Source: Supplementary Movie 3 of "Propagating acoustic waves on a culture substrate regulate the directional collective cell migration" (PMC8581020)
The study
The authors built a surface acoustic wave device that sends 14 MHz propagating acoustic waves along the glass on which cells grow, and test what waves of different intensity (set by the applied voltage) do to the collective migration of NIH-3T3 mouse fibroblasts.

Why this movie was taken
It compares the edge of the cell sheet with and without acoustic waves. Cells were seeded on one half of the glass while a PDMS block covered the other half; after 8 h of culture the block was removed and the wave was started at once, travelling parallel to the direction from the cell sheet towards the empty area. Phase contrast, no fluorescent marker. Three panels, top to bottom: 0 V (no wave), 4 V and 18 V. The cell sheet is on the left and the cell-free area on the right. The fixed red line in each panel marks the leading edge at 0 h. Images were taken every 5 min; the printed clock (HH:MM) runs from 00:00 to 07:55. Scale bars 100 µm.

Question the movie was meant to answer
How does the edge of the cell sheet behave over about 8 h at each voltage, and does it differ between voltages?

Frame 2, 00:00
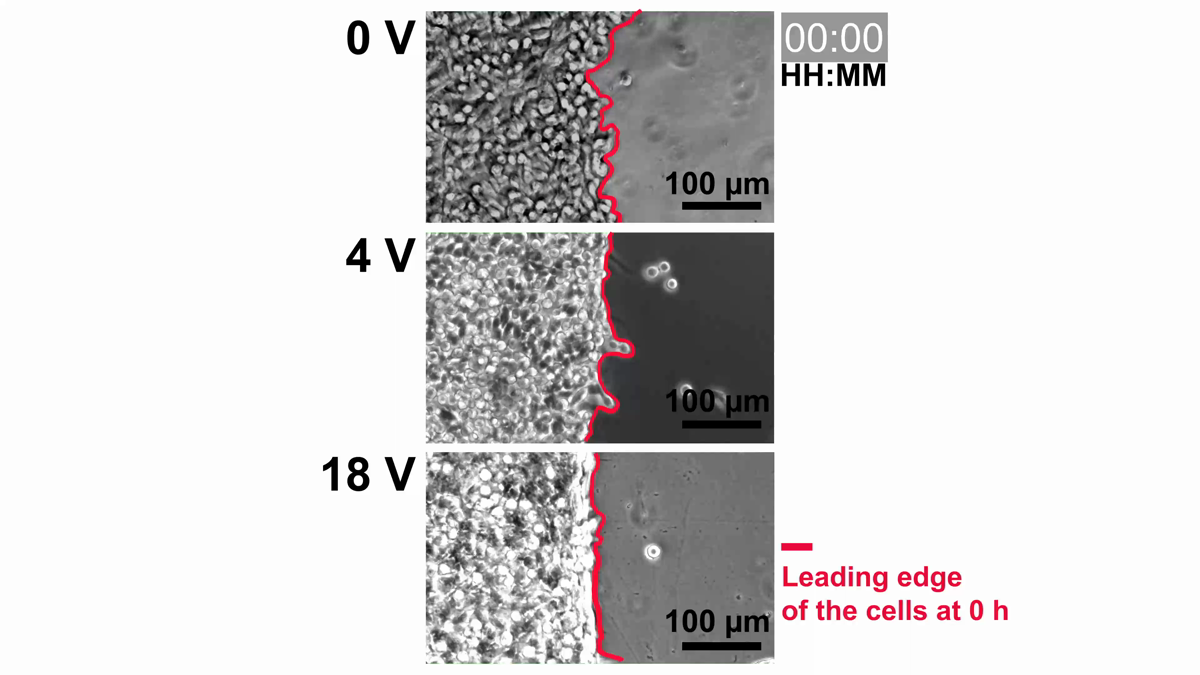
NIH-3T3 fibroblasts form a crowded sheet that has just gained a free border, because the PDMS block confining it is gone. Fibroblasts are mesenchymal cells with weaker, more transient contacts than epithelia. In other fibroblast cultures, contact inhibition of locomotion suppresses protrusion where cells touch, so border cells polarise toward open space. Rac and Arp2/3-driven actin assembly extends a lamellipodium, integrin adhesions grip the substrate, and myosin II pulls the rear forward. Cells behind follow as space opens and crowding pushes outward. The experiment asks whether a 14 MHz wave travelling in the direction of advance changes this, perhaps through vibration of the adhesions and cytoskeleton, fluid streaming or mild warming.

At time zero the cells have barely begun to respond. All three sheets are packed, with many rounded, phase-bright cells that are probably poorly spread or piled up after only 8 h of culture. The border is ragged at 0 V. At 4 V it is smoother apart from two short outgrowths, and at 18 V it is nearly straight, with bright, elongated cells lying along it, probably where they were pressed against the block. These starting differences precede any wave effect. The few round cells on the bare glass are probably stragglers or loosely attached, so they should not be counted as advance.

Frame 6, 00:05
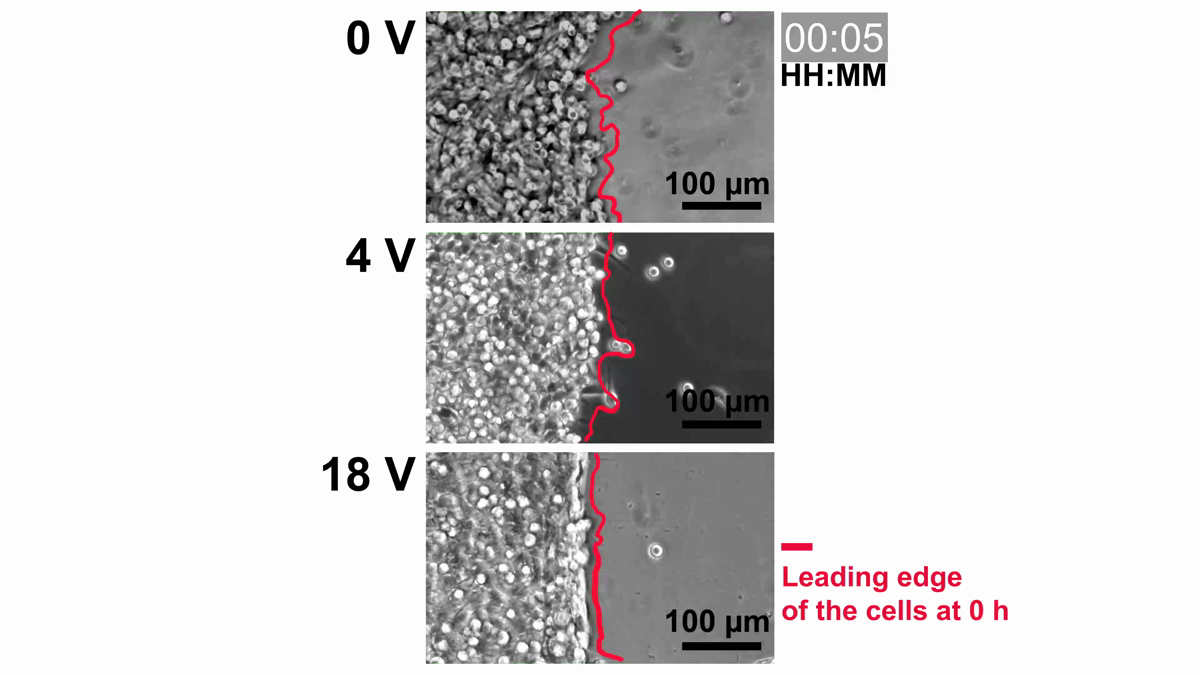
All three sheets pull back before any of them advances. The border now lies roughly 10-20 µm behind the 0 h line at 0 V and 4 V, and somewhat less at 18 V, so the wave is not needed for this. At 0 V the whole field shifts about 4 µm the same way, which explains only part of it. A few micrometres per minute is faster than fibroblasts usually crawl, which suggests recoil: actomyosin tension in the cells was probably balanced by attachment to the block or by young, weak adhesions, and border cells slipped inward when that support was lost. Cooling or medium exchange during handling could also make cells round up. Many more look round and phase-bright at 4 V, but isolated cells there change contrast too, so focus explains at least part of this.

At 4 V the cells at the tips of both outgrowths stay on the line while the sheet retreats behind them. A thin, straight strand now joins the lower one to the sheet, as expected of a well-anchored cell stretched under tension. This weakens my earlier suggestion that crowding pushes outward, at least at this stage. One of the three round stragglers disappears from its place and a similar cell appears some 65 µm away, just beyond the border, so unattached cells were probably moved by disturbed medium.

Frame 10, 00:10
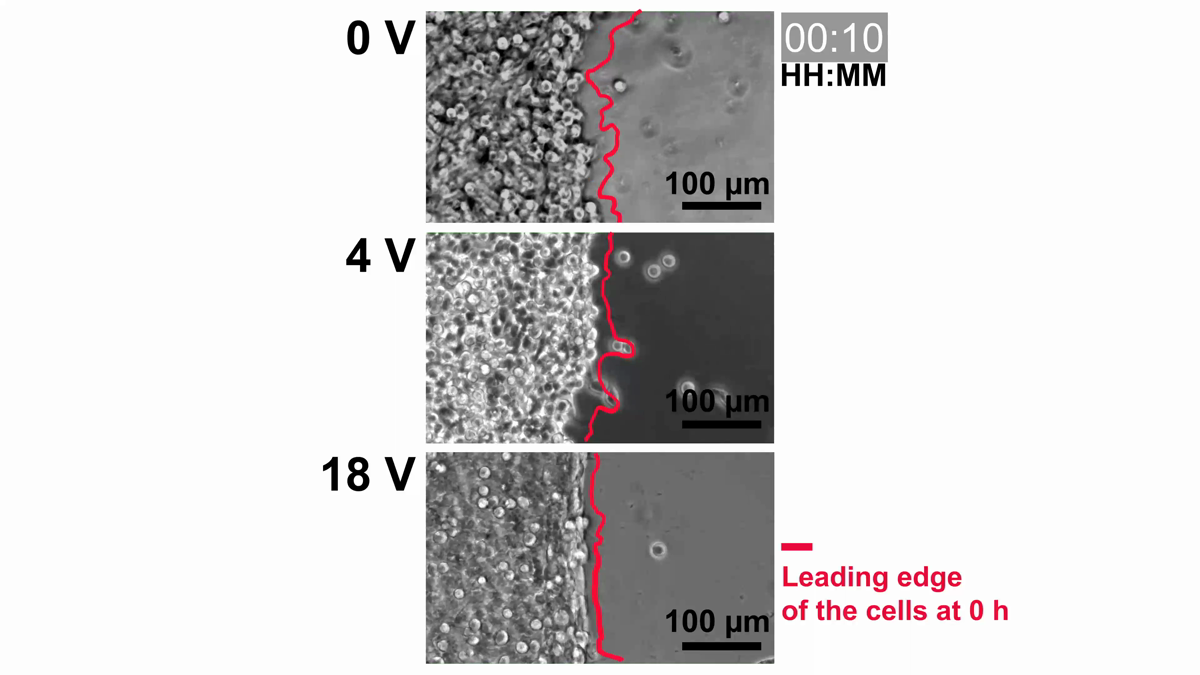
The sheets are still settling after losing the block, and none has begun to advance. At 0 V the border slips a little further behind the 0 h line, and at 4 V the retreat is clearest beside the lower outgrowth. At 18 V the straight border hardly moves in the field, although marks on the glass show the field itself creeping about 2 µm in the direction of advance, which hides a slip of that size. The recoil is therefore continuing in places, as expected if actomyosin tension is still redistributing through the sheet while weak adhesions give way. The border at 18 V cannot be called firmer because of the wave: the field shift masks part of its slip and its edge cells were aligned from the start.

At 4 V the lower outgrowth's tip cell keeps its place, but the thin straight strand is no longer distinct and a shorter, oblique link is seen instead. The strand probably detached or retracted while the tip's adhesions held.

Isolated cells change brightness together with the sheets at 4 V and 18 V, indicating a focus shift, so changes in cell roundness cannot be read from this step.

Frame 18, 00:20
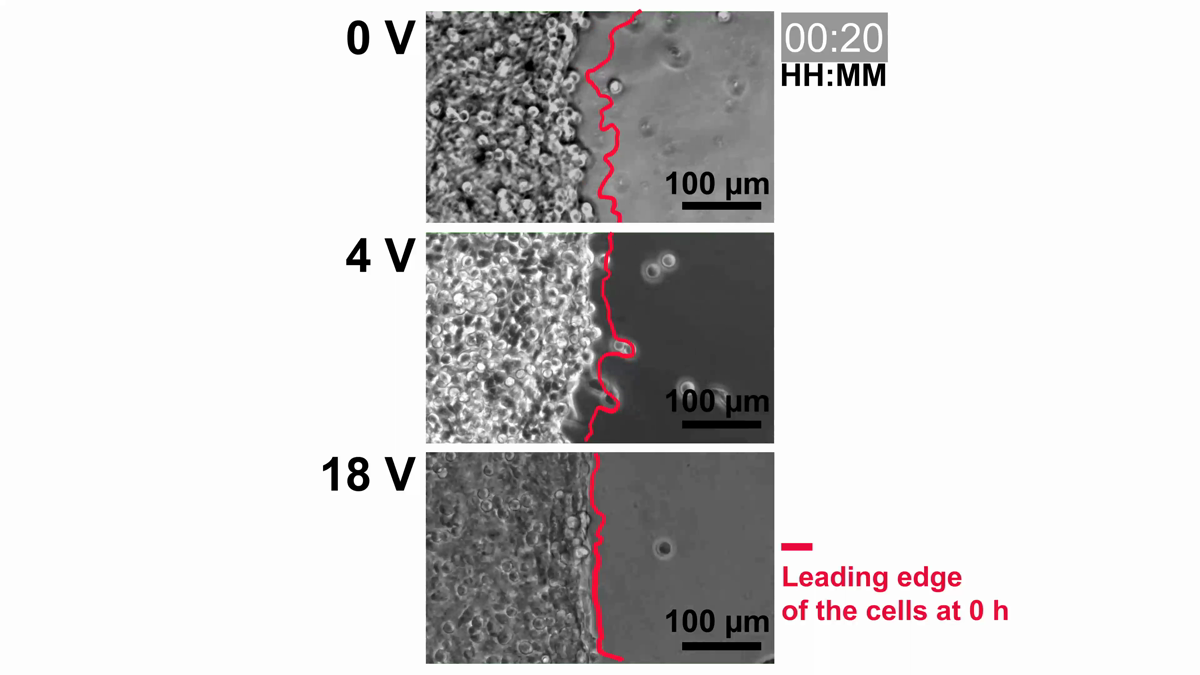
The unstimulated sheet is still drawing back, while the two exposed to waves have largely stopped. At 0 V the border slips several more micrometres behind the 0 h line and looks looser, with round cells along it. At 4 V the border barely shifts. At 18 V it keeps its place in the field, but the glass marks move about 3-4 µm in the direction of advance, so it is probably still slipping back slowly. Residual contractility with weak border adhesion probably explains the 0 V retreat. One field per voltage, with different starting edges, cannot show that waves stabilise the border.

At 4 V a round cell just beyond the border travels about 25 µm back to the sheet, against the wave direction, while its two neighbours stay put. Bulk flow is therefore an unlikely cause; a fine tether to the sheet or loose attachment is possible. Both outgrowth tips remain anchored. At 18 V the lone round cell moves about 9 µm away from the sheet in the field, but part of that is the same field shift; the remaining 5 µm or so could come from streaming or weak attachment, and defocus blurs the measurement.

The fading of bright round cells at 18 V is mostly defocus, since the lone cell darkens too, so it is not evidence of spreading.

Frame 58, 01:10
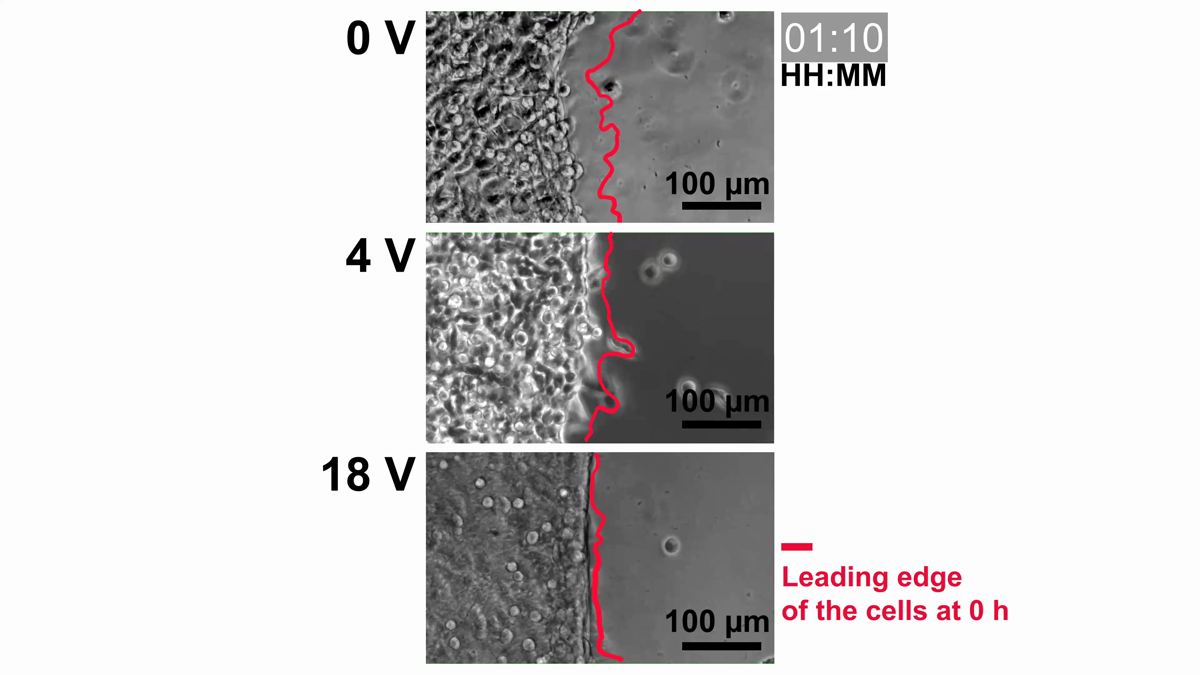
The fibroblasts are shifting from recoil to spreading, but no sheet has passed its 0 h line. At 0 V the border slides back roughly another 5-15 µm, far slower than the first jump, and now lies some 35-55 µm behind the line; its upper part becomes a smoother rim with elongated cells. Slow contraction probably still outweighs protrusion there. The 4 V border barely moves. The 18 V border stays straight and about 10 µm behind its line, but the glass marks have crept about 6 µm more in the direction of advance, so this sheet too has slid back slowly and its apparent steadiness is partly a field shift.

At 4 V, round border cells become fewer and thin grey sheets extend from the edge, probably young lamellipodia anchoring it before it advances. The isolated pair keeps its contrast, so this flattening is unlikely to be a focus effect. The focus does change at 0 V and 18 V, making spreading inside those sheets harder to judge.

At 18 V the lone cell's further movement along the wave is largely matched by the glass marks, so it gives little evidence of streaming or crawling here. Neither this cell nor the steadier edge can be attributed to waves.

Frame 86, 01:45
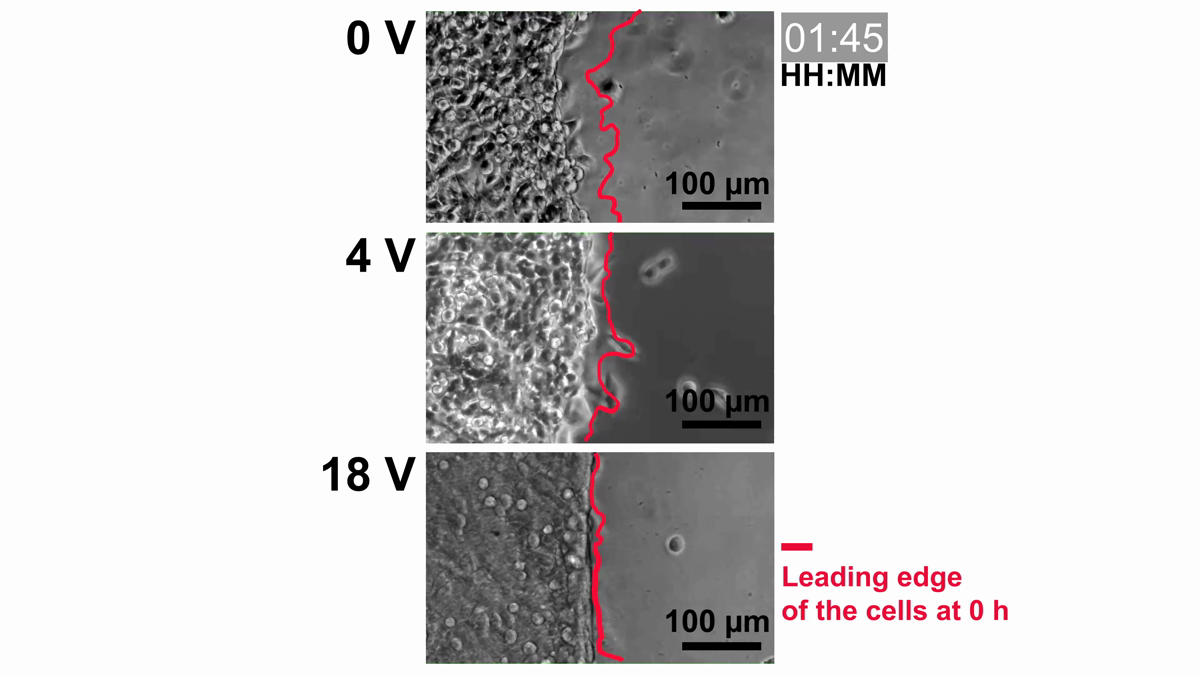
The sheets are moving from retreat to anchoring and spreading, though none has clearly crossed its 0 h line. At 0 V the backward slide has nearly stopped, and thin flaps now reach out between the round cells along the middle and lower border. Actin-driven protrusion and new adhesions are probably beginning to balance contractile tension, without any wave. The lone 0 V cell that was round on bare glass at the start, just beyond the upper border, has flattened into a dark, irregular shape, so it too has probably gripped the glass.

At 4 V the outgrowth cells flatten and elongate, and the thin grey margin around the lower outgrowth widens while the main border gains only a few micrometres. The isolated pair spreads from two rounded cells into one elongated, joined body. They were separate beforehand, so this is contact and adhesion rather than division; it also shows that spreading here does not require the sheet.

At 18 V the dense border stays straight and gains under 2 µm relative to the glass, within measurement error. The lone cell moves about 5 µm more along the wave than the glass marks do but remains round, which fits passive displacement better than crawling, without proving it. No voltage-dependent advance is established yet.

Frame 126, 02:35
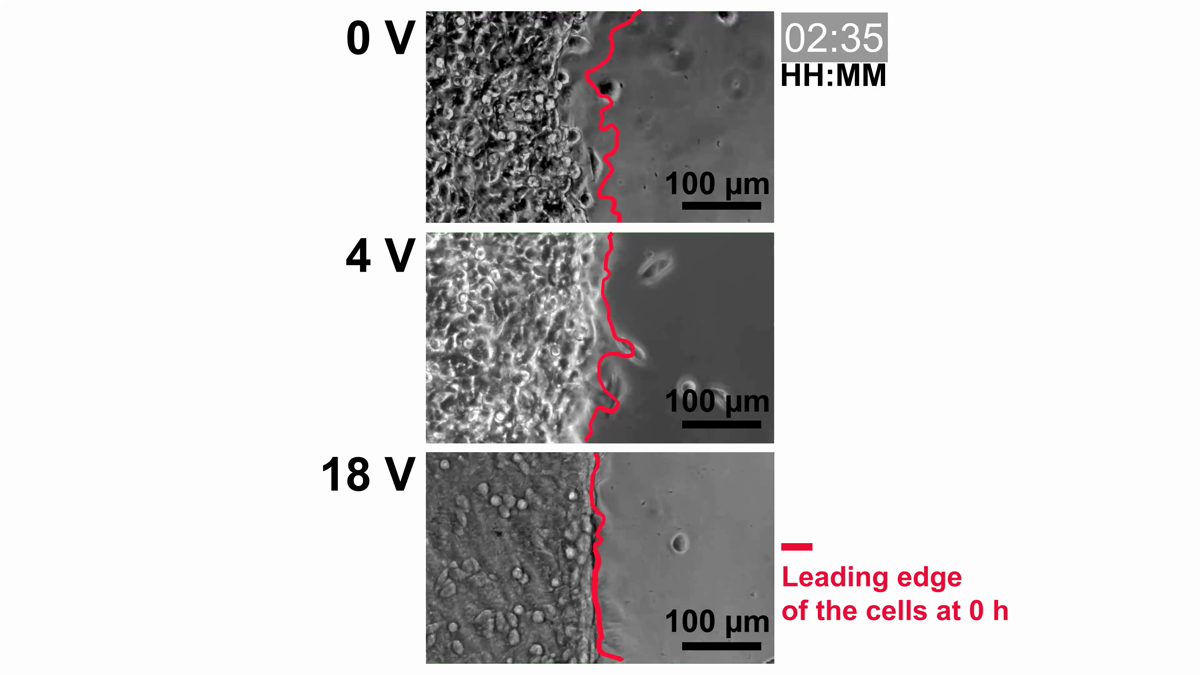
Individual border fibroblasts are now polarising, and protrusion is starting to offset the earlier retreat, with or without waves. At 0 V, a rounded cell appears just outside the lower border within about 10 minutes, then flattens over the next half hour into a thin spindle lying along the edge. It probably squeezed out of the crowded sheet and spread once its integrins gripped bare glass. The 0 V border as a whole remains well behind its 0 h line, so release of single cells has not yet become collective advance.

At 4 V, the tip cell of the upper outgrowth extends roughly 10 µm past the line, while the grey margin of the main border gains only a few micrometres.

At 18 V, faint, fan-shaped sheets come out from under the dense border, first along its lower part and then near its upper end; the lower ones already reach roughly 30 µm past the line. They are probably lamellipodia of border cells low on the glass. The dense border itself only appears to regain its line: the glass has shifted about 15 µm in the direction of advance since the start, so the border remains about that far behind its true starting place.

The lone 18 V cell moves about 4 µm farther while the glass marks stay still, and becomes slightly oval, so early spreading may now add to passive drift.

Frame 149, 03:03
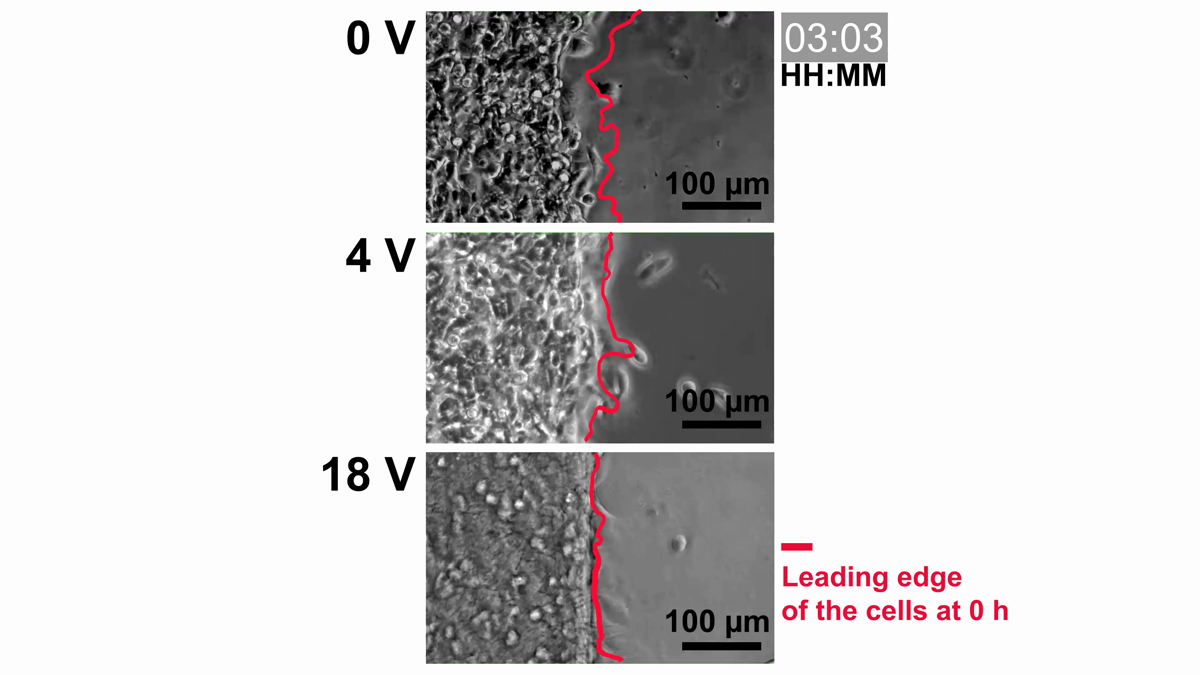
The border fibroblasts at 18 V keep pushing thin lamellipodia onto bare glass, while their dense sheet stays at or just behind the 0 h line. Fan-shaped protrusions reach roughly 20 µm past the line near the upper border and up to about 45 µm in the lower half. A focus change makes them easier to see, but both keep their places over about 15 minutes and so are probably real. This is actin-driven protrusion ahead of bulk movement: adhesions must mature and myosin must pull the bodies forward before the sheet advances. Because the field shifted about 15 µm early on, the true reach from the starting edge is shorter.

At 0 V, a border cell that had rounded up splits into two smaller round cells in contact at about 02:54. This is a division, so some rounding at the border is mitotic, and cells keep cycling here while the border remains well behind its line. The escaped spindle stays beside it.

At 4 V the lower outgrowth's cell bulges slightly farther past the line and the upper tip cell becomes shorter and rounder. The thin margin of the upper main border now reaches its line, although the dense cells behind it hardly move.

The 18 V lone cell barely moves, and defocus makes early spreading uncertain. Its staying put argues against strong, steady streaming.

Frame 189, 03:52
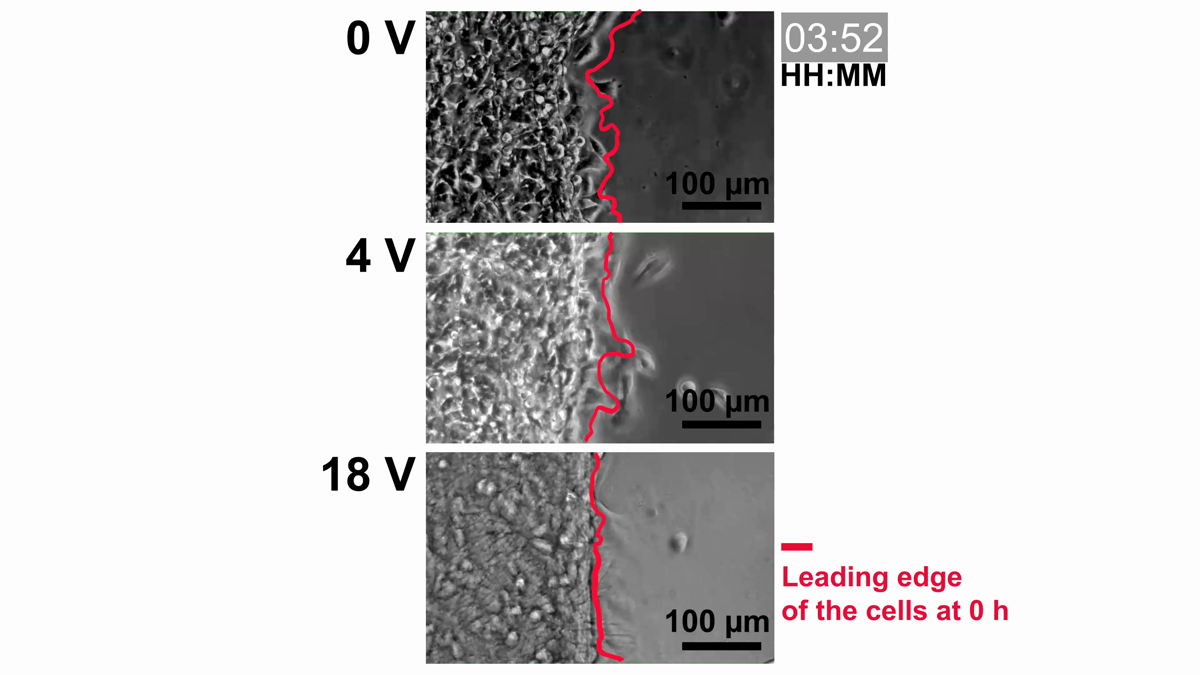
The unstimulated sheet has turned from retreat to advance: its border fibroblasts now polarise and spread toward the open space without any wave. Along the lower 0 V border, the escaped spindle broadens and its neighbours become pointed, triangular cells reaching almost to the 0 h line, while the elongated cells at the upper border also move forward. The main border recovers only roughly 10 µm and still lies behind the line, so protrusion and new adhesions are probably just beginning to outweigh contractile tension.

At 4 V, the lower outgrowth's cell lengthens along the edge and spreads farther past the line. The main border joins in: its thin margin now lies roughly 10 µm beyond the line along the upper half, although the dense cells behind have hardly followed.

At 18 V, the fans persist over the whole interval and the lower ones reach roughly 50 µm past the line in the field, but the dense sheet does not follow. More elongated outlines appear inside that sheet, perhaps from cells flattening, though focus may contribute. The lone 18 V cell hardly moves, again arguing against strong streaming.

